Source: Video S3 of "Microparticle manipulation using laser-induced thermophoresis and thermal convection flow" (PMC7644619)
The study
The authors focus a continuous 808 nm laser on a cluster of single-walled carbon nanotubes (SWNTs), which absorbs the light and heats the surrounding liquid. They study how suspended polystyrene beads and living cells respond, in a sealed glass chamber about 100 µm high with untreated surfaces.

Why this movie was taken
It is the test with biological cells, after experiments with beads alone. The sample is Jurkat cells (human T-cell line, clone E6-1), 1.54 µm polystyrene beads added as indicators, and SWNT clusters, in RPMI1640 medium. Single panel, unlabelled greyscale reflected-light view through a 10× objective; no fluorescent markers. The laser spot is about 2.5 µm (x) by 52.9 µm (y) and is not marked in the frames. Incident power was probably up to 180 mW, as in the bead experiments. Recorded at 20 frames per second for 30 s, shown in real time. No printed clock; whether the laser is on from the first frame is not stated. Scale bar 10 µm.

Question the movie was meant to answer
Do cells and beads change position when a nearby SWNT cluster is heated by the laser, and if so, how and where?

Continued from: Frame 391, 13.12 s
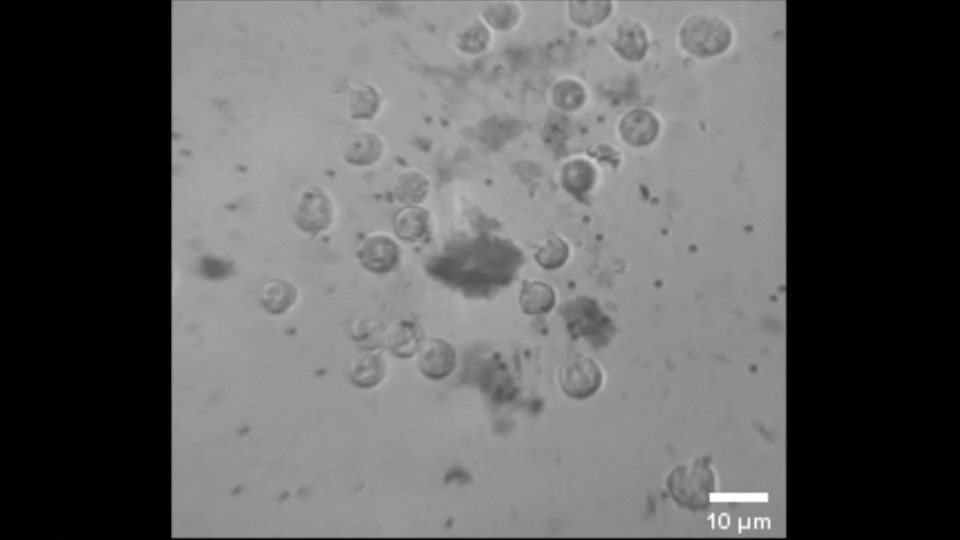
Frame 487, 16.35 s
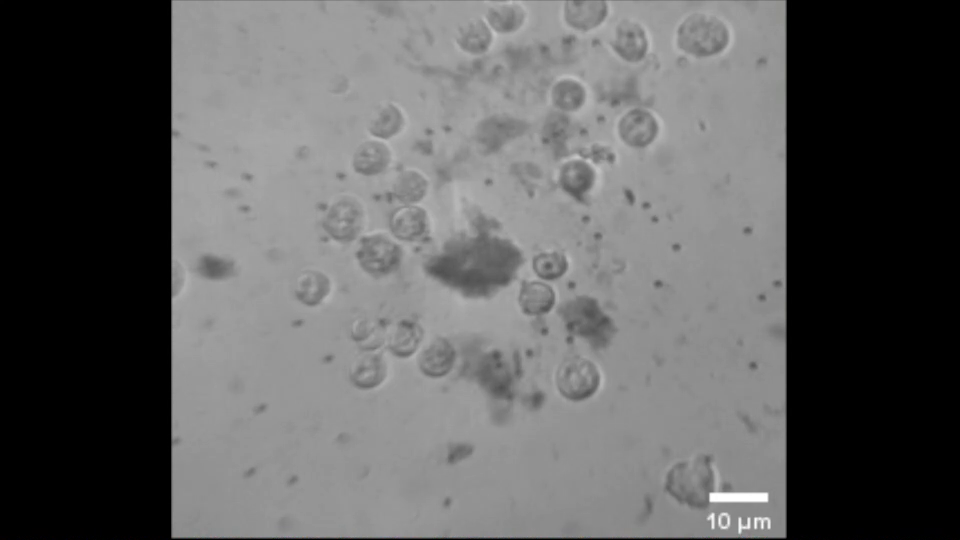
The medium, probably still heat-driven, keeps feeding Jurkat cells into a crescent on the cluster's flank, and another held cell comes loose. The trailing member of the pair that had separated barely moves until about 14.2 s, then travels roughly 5 µm inward at about 2 µm/s. A faint round body near its starting place has been fixed there since the first frame, so the cell did not shed it. Steady drag probably overcame a weak attachment. The cell closes on its former partner, which advances about 2 µm.

The large outer cell covers about 5.2 µm but slows after 15.3 s as it nears the cells already gathered, while a lone cell with open medium ahead keeps about 1.9 µm/s. Crowding or local resistance therefore explains the slowing better than fading inflow.

Across the cluster, the notched cell slides nearly 2 µm toward its neighbour. The dark spot now inside its outline is a bead that had been stuck at that same place since before 6.5 s: the bead stays fixed and the cell moves over it, so it is neither an injury nor an internal change. The cell's upper margin stays ragged. Some beads there move 2-2.5 µm inward while others stay fixed; a blurred object near the edge drifts outward, consistent with return flow. No bubble is seen.

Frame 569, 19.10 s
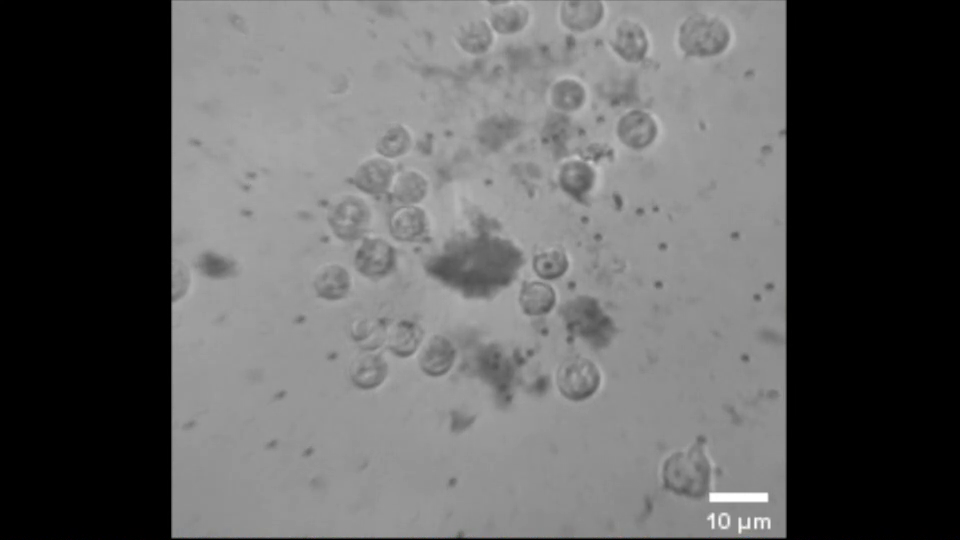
The inflow, probably still heat-driven, is now mostly compacting the crescent of Jurkat cells. The reunited pair comes in about 3-3.5 µm, its leading cell stopping against the next cell and its trailing member closing up behind. The large outer cell gains only about 1 µm, while a cell it presses toward yields about 0.6 µm, partly outward, so crowded cells still rearrange. The lone cell, still with open medium around it, slows from about 1.8 to 0.9 µm/s, so crowding alone cannot explain every slowdown.

The flow itself persists: outer beads cover 4-6 µm, and a nanotube clump tumbles inward about 5 µm. A defocused object moves inward at roughly 5 µm/s before fading, which suggests faster liquid away from the focal plane.

Across the cluster, an irregular outer cell drifts in about 1.5 µm and its projection looks longer, with a dark bead-sized spot at its tip. Rotation, attached material or membrane deformation could each explain that; injury is unproven. The four-cell group stays held, and no bubble appears.

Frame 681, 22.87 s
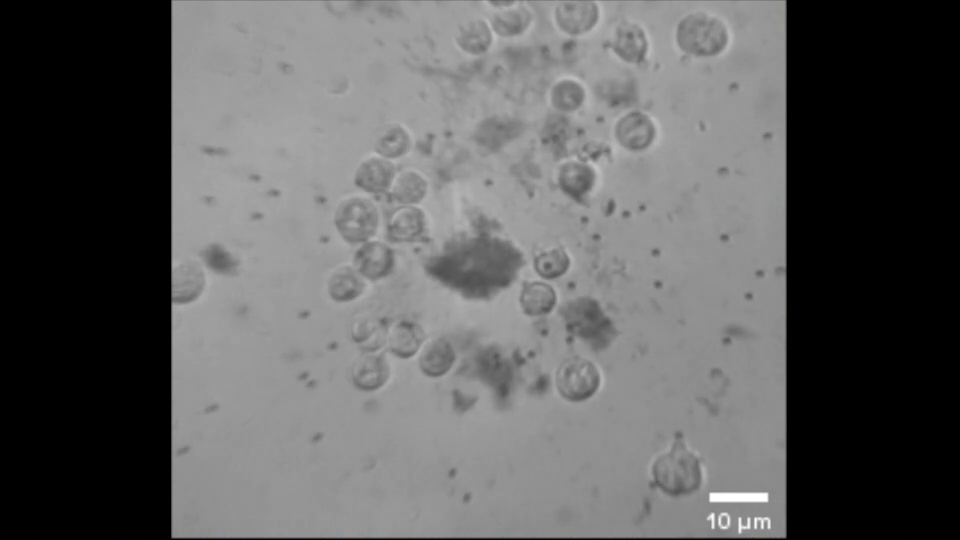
The medium, probably still heat-driven, is filling the last gaps in the Jurkat crescent. The small free cell on its outer flank comes in about 2.5 µm, mostly before 20.4 s, then nearly stops as it meets the next cell, which barely shifts. The large cell above it moves just over 1 µm inward. The four-cell group stays held, leaving open medium between it and the cluster.

Transport has not run down. Another cell enters from the outer edge at about 0.7 µm/s, and a nanotube clump comes in about 2-3 µm. Outside the four-cell group, one bead travels 12 µm, near 3.3 µm/s, closing on another that makes only 5 µm. On the crescent's side a blurred object goes the other way from about 20.2 s, some 11 µm outward at nearly 4 µm/s, passing an inbound bead without deflecting it. The two must lie at different heights, so return flow now shows on this flank as well as across the cluster.

The irregular outer cell drifts in about 2 µm while its projection swings toward the cluster, keeping roughly its length. Rotation or flow swinging a tether or attached material now seems likelier than active extension. No bubble or new blebbing appears.

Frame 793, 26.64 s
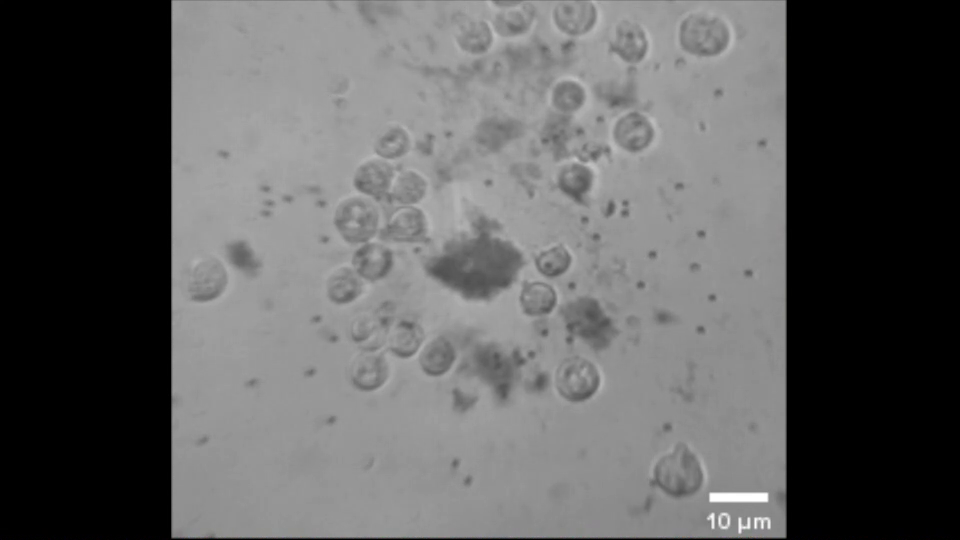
The inflow, probably still heat-driven, now acts mainly on material outside the Jurkat crescent, whose members barely move. The cell that entered from the outer edge covers about 4 µm, near 1 µm/s, and the blurred nanotube clump ahead of it keeps pace. This matched drift of living and inert material again points to shared flow, with the cell as passive cargo.

Outside the crescent, beads bunch: a blurry one travels about 17 µm, near 4.5 µm/s, past others that make only about 2 µm, and across the cluster another covers a similar distance inward. Such differences between close neighbours fit liquid moving faster away from the glass. On the crescent's side the blurred outgoing object continues about 9 µm farther from the cluster before it leaves, and a fainter one follows at a similar speed, so inflow and return flow run together. Of the two beads outside the four-cell group, the faster catches another at about 24.7 s; only one is resolved afterward.

The irregular outer cell stalls as its projection shortens and the dark spot at its tip separates inward by about 2.4 µm. Some of the projection's earlier apparent length was therefore probably a bead or debris, perhaps tethered. No bubble or clear new blebbing appears.

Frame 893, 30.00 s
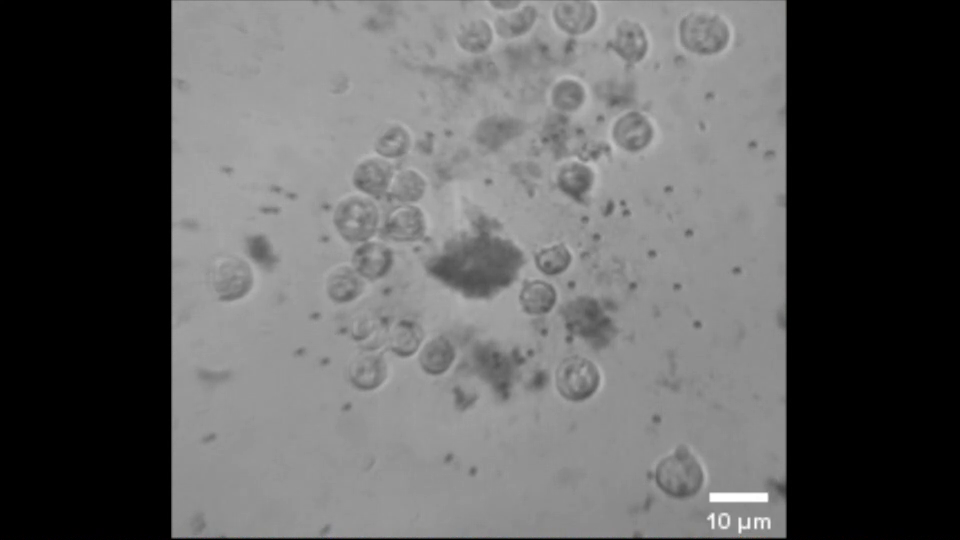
The inflow, probably still heat-driven, continues to the last frame, although the Jurkat crescent itself has stopped rearranging. The incoming outer cell covers about 4.5 µm at 1.3 µm/s, and the nanotube clump ahead makes about 4 µm, again moving together. Outside the four-cell group, a bead travels nearly 10 µm towards one that makes 3 µm; across the cluster, several beads still come in by about 2 µm while a very faint blurred object drifts outward.

The irregular outer cell stays put and looks rounder as its projection shrinks to a small knob. Rotation or membrane recoil could explain this; blebbing cannot be excluded. The cell nearest the cluster that had become notched keeps its ragged margin.

Over 30 s, loose cells were carried inward by micrometres per second and came to rest against other cells, beads or clumps, most of the arrivals with their near faces roughly 5-18 µm from the cluster and open medium inside them. In this study's bead-only movie, beads also halt short of the cluster with no cells to block them, so contact and adhesion are probably not the whole story; thermophoresis away from the heat could balance the inflow. Objects leaving at another height support convection as the inward drive. Without a laser-off comparison this movie cannot prove heating caused it. No bubble is seen, and viability is untested.

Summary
Nanotube clusters absorb the laser light and probably warm the medium, which rises, draws cooler liquid inward along the glass and spreads outward at another height. Jurkat cells ride the inflow passively. Opposed inward drift is already measurable by 0.27 s, and by 1.61 s the two fastest cells have averaged about 2.6-3.9 µm/s, far faster than T-cell crawling. Neighbouring beads range from stationary to several µm/s, probably because of differences in height and adhesion. From the first frames a fragment leaves the cluster's edge and travels outward about 37 µm by 8.9 s, blurring as it goes; other blurred objects move outward at about 4 µm/s at 10-14 s and 20-27 s.

At about 5.3 s the first free cell meets one already beside the cluster. Between then and about 20 s, arrivals from tens of micrometres away come to rest against others, building a crescent on one flank and a four-cell group next to it. Some bound cells release in turn, at about 12 and 14 s. Most cells on the opposite, debris-rich side move much less. After about 23 s the crescent is nearly static, but outer cells, beads and clumps keep arriving until 30 s. No bubble is seen.

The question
Yes, both cells and beads change position, mostly inward toward the central cluster. Comparing 0.00, 6.52, 16.35 and 30.00 s shows this best: several cells on one flank travel roughly 20-30 µm, and the large cell on the other side about 14 µm, stopping beside a second clump. Arrivals collect unevenly, with near faces about 5-18 µm from the cluster's edge, while others stay attached throughout.

The movie answers whether and where clearly, and how in part. Inflow near the glass together with blurred objects going out is the pattern of a convection roll. The study's bead-only movie made at two focal planes fits: sharp beads move outward at about 2 µm/s in one plane and inward at about 1 µm/s in the other. Thermophoresis more likely opposes the approach than drives it: in a comparable heater, polystyrene beads were pushed outward and gathered in a ring where this balanced the inflow [PMC11368956], though beads can instead be drawn to heat in low-salt liquid, the sign changing at high salt [PMC5113121]. Without a laser-off period or temperature map, heating is not proven here as the cause.

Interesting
Arrivals stop with open medium ahead. In the other bead-only movie beads also halt, mostly 8-20 µm from the cluster, without cells to block them. A balance of inflow and outward thermophoresis is a good candidate; glass adhesion, blocking and upward flow near the heater also contribute or could. Confidence is moderate. Passivated glass and repeated laser on-off cycles, with tracers tracked in three dimensions, would separate these.

One cell's dark material swings round it from the start and separates by 6.52 s. By 16.35 s the material lies several micrometres inward, while the cell lags; another cell keeps its own. Nanotube attachment may vary in strength. I am confident of separation, less of the material's identity. Raman imaging during controlled flow could test both.

One of the two cells beside the heater flattens by 6.5 s, becomes notched by about 10 s and stays ragged; it later slides over a stuck bead, which looks like a dark spot inside it. One member of the four-cell group looks smaller and paler by 16.35 s, and the irregular outer cell is lobed, then rounded with a knob at 30.00 s. Heat injury or blebbing is possible, most plausibly in the cell beside the heater, but focus, rotation, tethering or attached debris could explain all three. Confidence is low. Confocal imaging with membrane and viability dyes, plus unheated controls, would help.

